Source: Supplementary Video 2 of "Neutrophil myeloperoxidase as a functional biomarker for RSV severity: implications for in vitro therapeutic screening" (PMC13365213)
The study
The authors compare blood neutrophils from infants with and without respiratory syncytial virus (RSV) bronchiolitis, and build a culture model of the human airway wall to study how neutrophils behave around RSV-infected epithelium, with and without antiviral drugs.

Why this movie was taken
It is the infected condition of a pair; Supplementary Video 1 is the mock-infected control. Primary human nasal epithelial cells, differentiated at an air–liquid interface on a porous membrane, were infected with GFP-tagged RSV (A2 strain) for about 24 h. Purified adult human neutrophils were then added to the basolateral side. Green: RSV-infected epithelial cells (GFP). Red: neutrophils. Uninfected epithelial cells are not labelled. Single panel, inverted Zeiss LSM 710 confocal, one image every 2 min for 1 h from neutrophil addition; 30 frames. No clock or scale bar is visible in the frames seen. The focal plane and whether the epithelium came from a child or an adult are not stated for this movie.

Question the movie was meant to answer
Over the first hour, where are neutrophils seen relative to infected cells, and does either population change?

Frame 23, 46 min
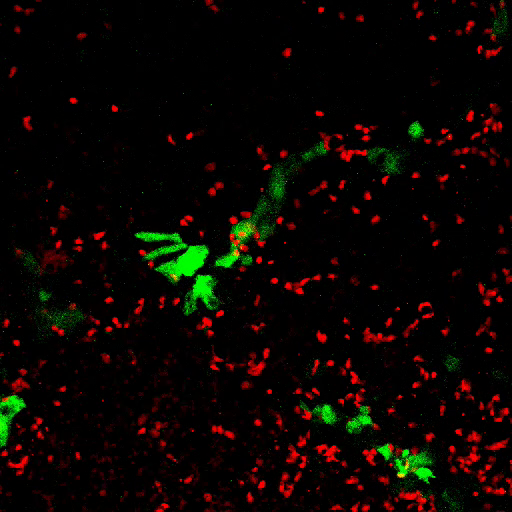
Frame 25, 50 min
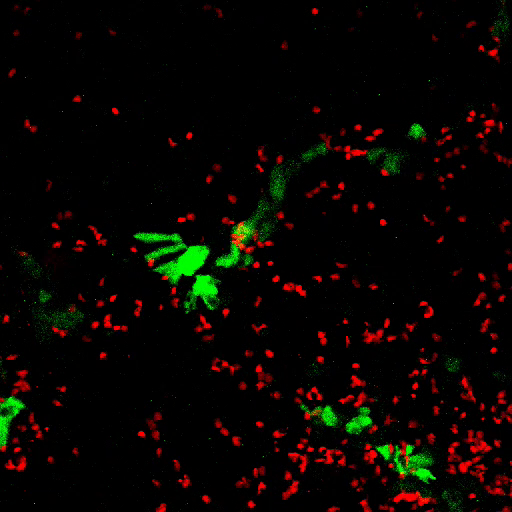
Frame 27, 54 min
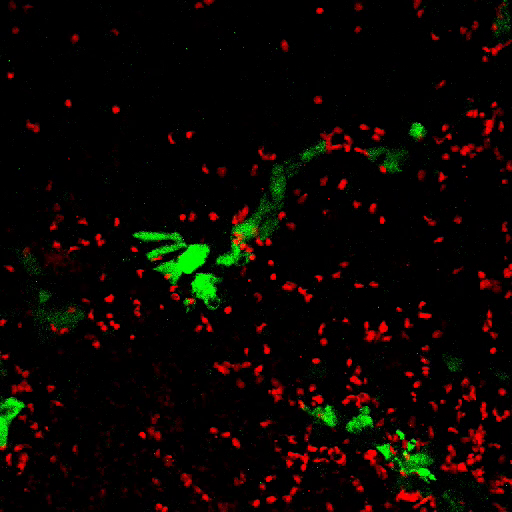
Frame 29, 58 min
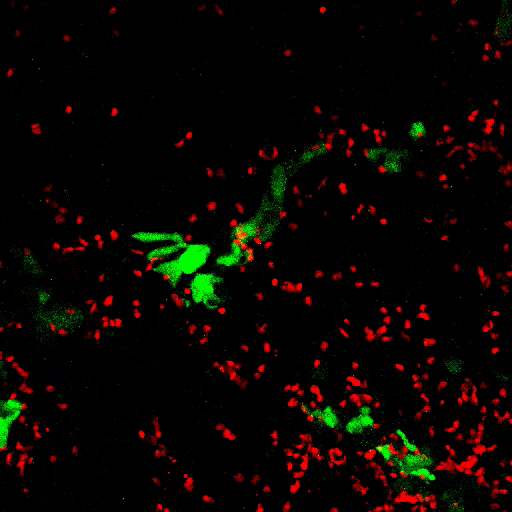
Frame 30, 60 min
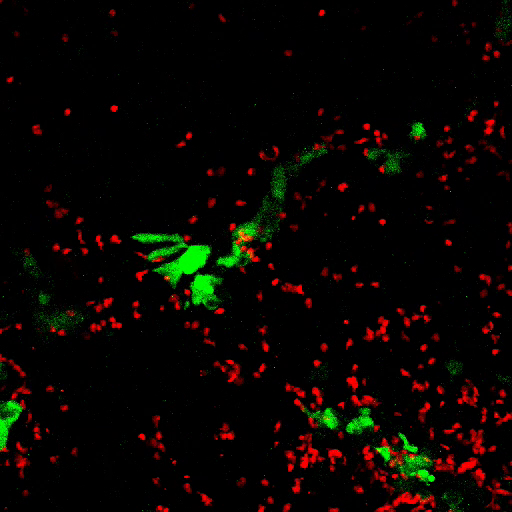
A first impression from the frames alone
An infected cell grows a thin GFP-positive arm while neutrophils occupy the cleft beside it. Seen: a new lobe rises above the old outline by 46 min, separate-looking pieces lie beyond it at 54 min, and these become a continuous bar at 56 min and a strand with a thick base at 58-60 min. Neutrophil signal lies between arm and body. GFP in new positions cannot be produced by masking. Inference: neutrophils wedge or drag the cell, the cell is blebbing or dying, or RSV-driven cytoskeletal change produces a protrusion (RSV is known to induce filopodia in airway-type cells, though this arm looks much thicker than one).

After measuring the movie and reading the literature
One virus-infected airway cell seems to break up
In the last quarter-hour of one movie, one bright virus-infected airway cell with neutrophils around it dims, spreads and splits, and an elongated piece about 30-40 micrometres long appears in new ground and looks cut off in this image plane; whether neutrophils cause it is untested.

Two limits come first. This is one event in one movie, and the test for neutrophil enrichment around it was not significant (pooled p 0.10 between piece and body, 0.21 around the piece). The controls that would show cause, infected cultures without neutrophils, depth stacks and death dyes, are not available.

The first reader nevertheless saw something real. Dark ground beside the lower right group holds almost no bright pixels for 22 frames, then gains 16, 64, 112 and about 135. No other new green patch exceeds 43 pixels. Drift is small, the wedge neighbour is steady and the piece is sharp-edged.

Its shape was misread. It looks less like an arm growing than one cell coming apart or being displaced. The likely source is a compact bright cell in the cleft. GFP in its box falls by about half over 37 minutes and rebounds as it spreads, and at 50 minutes two limbs flank a red column. Several pieces are visible at 54 minutes, and one bent bar at 56-60 minutes, about 30-39 by 8-12 micrometres. From frame 26 the link to the body is mostly 26-38 grey levels against about 200 in the piece; at 54 minutes the lower pieces are still bridged at about 90. A join above or below the plane remains possible, and in-plane GFP ends above its starting value, so depth movement takes part.

Are neutrophils the cause? This cell has the most neutrophil contact of 20 bright segments, 27 of 30 frames, but that comparison was made afterwards. Of 10 well-contacted segments only this 1 breaks up, and some segments without contact lose as much GFP or more. Wedging or dragging is therefore untested inference. A viral filopodium is unlikely at this width.

The paper shows this movie at 0, 18 and 36 minutes, before the event, and boxes a different cell for GFP loss. Text, Figs 5 and 7 and the supplements read do not describe it. The nearest opened paper, PMC7406857, already shows an infected cell eliminated within 50 minutes of adding neutrophils, and PMC11334017 reports one disappearing. What remains new is a single view of how such loss might look: splitting and relocation of bright material. The deciding test is fast z-stacks with membrane and death dyes, with and without neutrophils and with LFA-1 blockade, counting break-ups per infected cell.

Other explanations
1. Existing material tilts or rises into the plane (about 0.3 as main cause). FOR: in-plane GFP of cleft plus new box goes from about 29k (f19) to 79k (f28), above the start of about 53k; saturation limits these sums. AGAINST: neighbours do not brighten with it, and the shape passes through limbs, pieces and bar. SEEN: the rise; UNTESTED: depth. It probably contributes in any case.
2. Blebbing, death or extrusion from the virus without neutrophil force (overlaps with the best account; not excluded). FOR: GFP loss in uncontacted segments. AGAINST: no marker either way.
3. Virus-driven filopodium (below 0.05). AGAINST: 8-12 um wide, mostly unattached in plane; filopodia are described as slender actin protrusions in A549 cells.
4. GFP-laden cell crawling away (about 0.05). AGAINST: little red in the piece; an unlabelled cell is not excluded.
5. Drift, global focus change, repeated frames, display artefact (below 0.02): against, checks.

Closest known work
Nearest: PMC7406857 (opened at passages). Same virus and assay type; Fig. 5h and video 3 show elimination of a GFP-positive cell within 50 min of adding neutrophils, plus rounding and cell loss. What is left as new: one cell seen to split, with a bright piece in new ground; not mentioned in the passages read, and its videos could not be viewed.
PMC11334017 (opened at passages): Supplementary Video 1, a GFP-expressing cell disappears during migration; no splitting in passages read.
PMC7307165 (opened at passages): apical neutrophils, more detachment and lower GFP at 1 h; not followed cell by cell.
PMC5928117 (opened at passages): A549, detachment with RSV and neutrophils.
PMC5142808 (opened at passages): RSV filopodia and motility in A549; slender structures.
PMC11137455 (opened at passages): infant versus adult neutrophils; nothing on this in passages read.

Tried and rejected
Neutrophil enrichment: per-frame corridor p 0.10-0.17; pooled p 0.10, ring p 0.21. The ring test in a check came back empty because of a coding error (dilation with iterations=0 fills the image); fixed and rerun in a check. Contact versus break-up: 1 of 10 well-contacted segments, 0 of 10 others; too few to test. Contact versus GFP loss: no clear relation; uncontacted segments reach 0.33-0.53. Overlap by object: dominated by dim objects, not used. Second outgrowth on the lower right cell: 10-20 px, weak. Drift, focus, blur and repeated frames: rejected. Mock movie: no infected cells, no test.

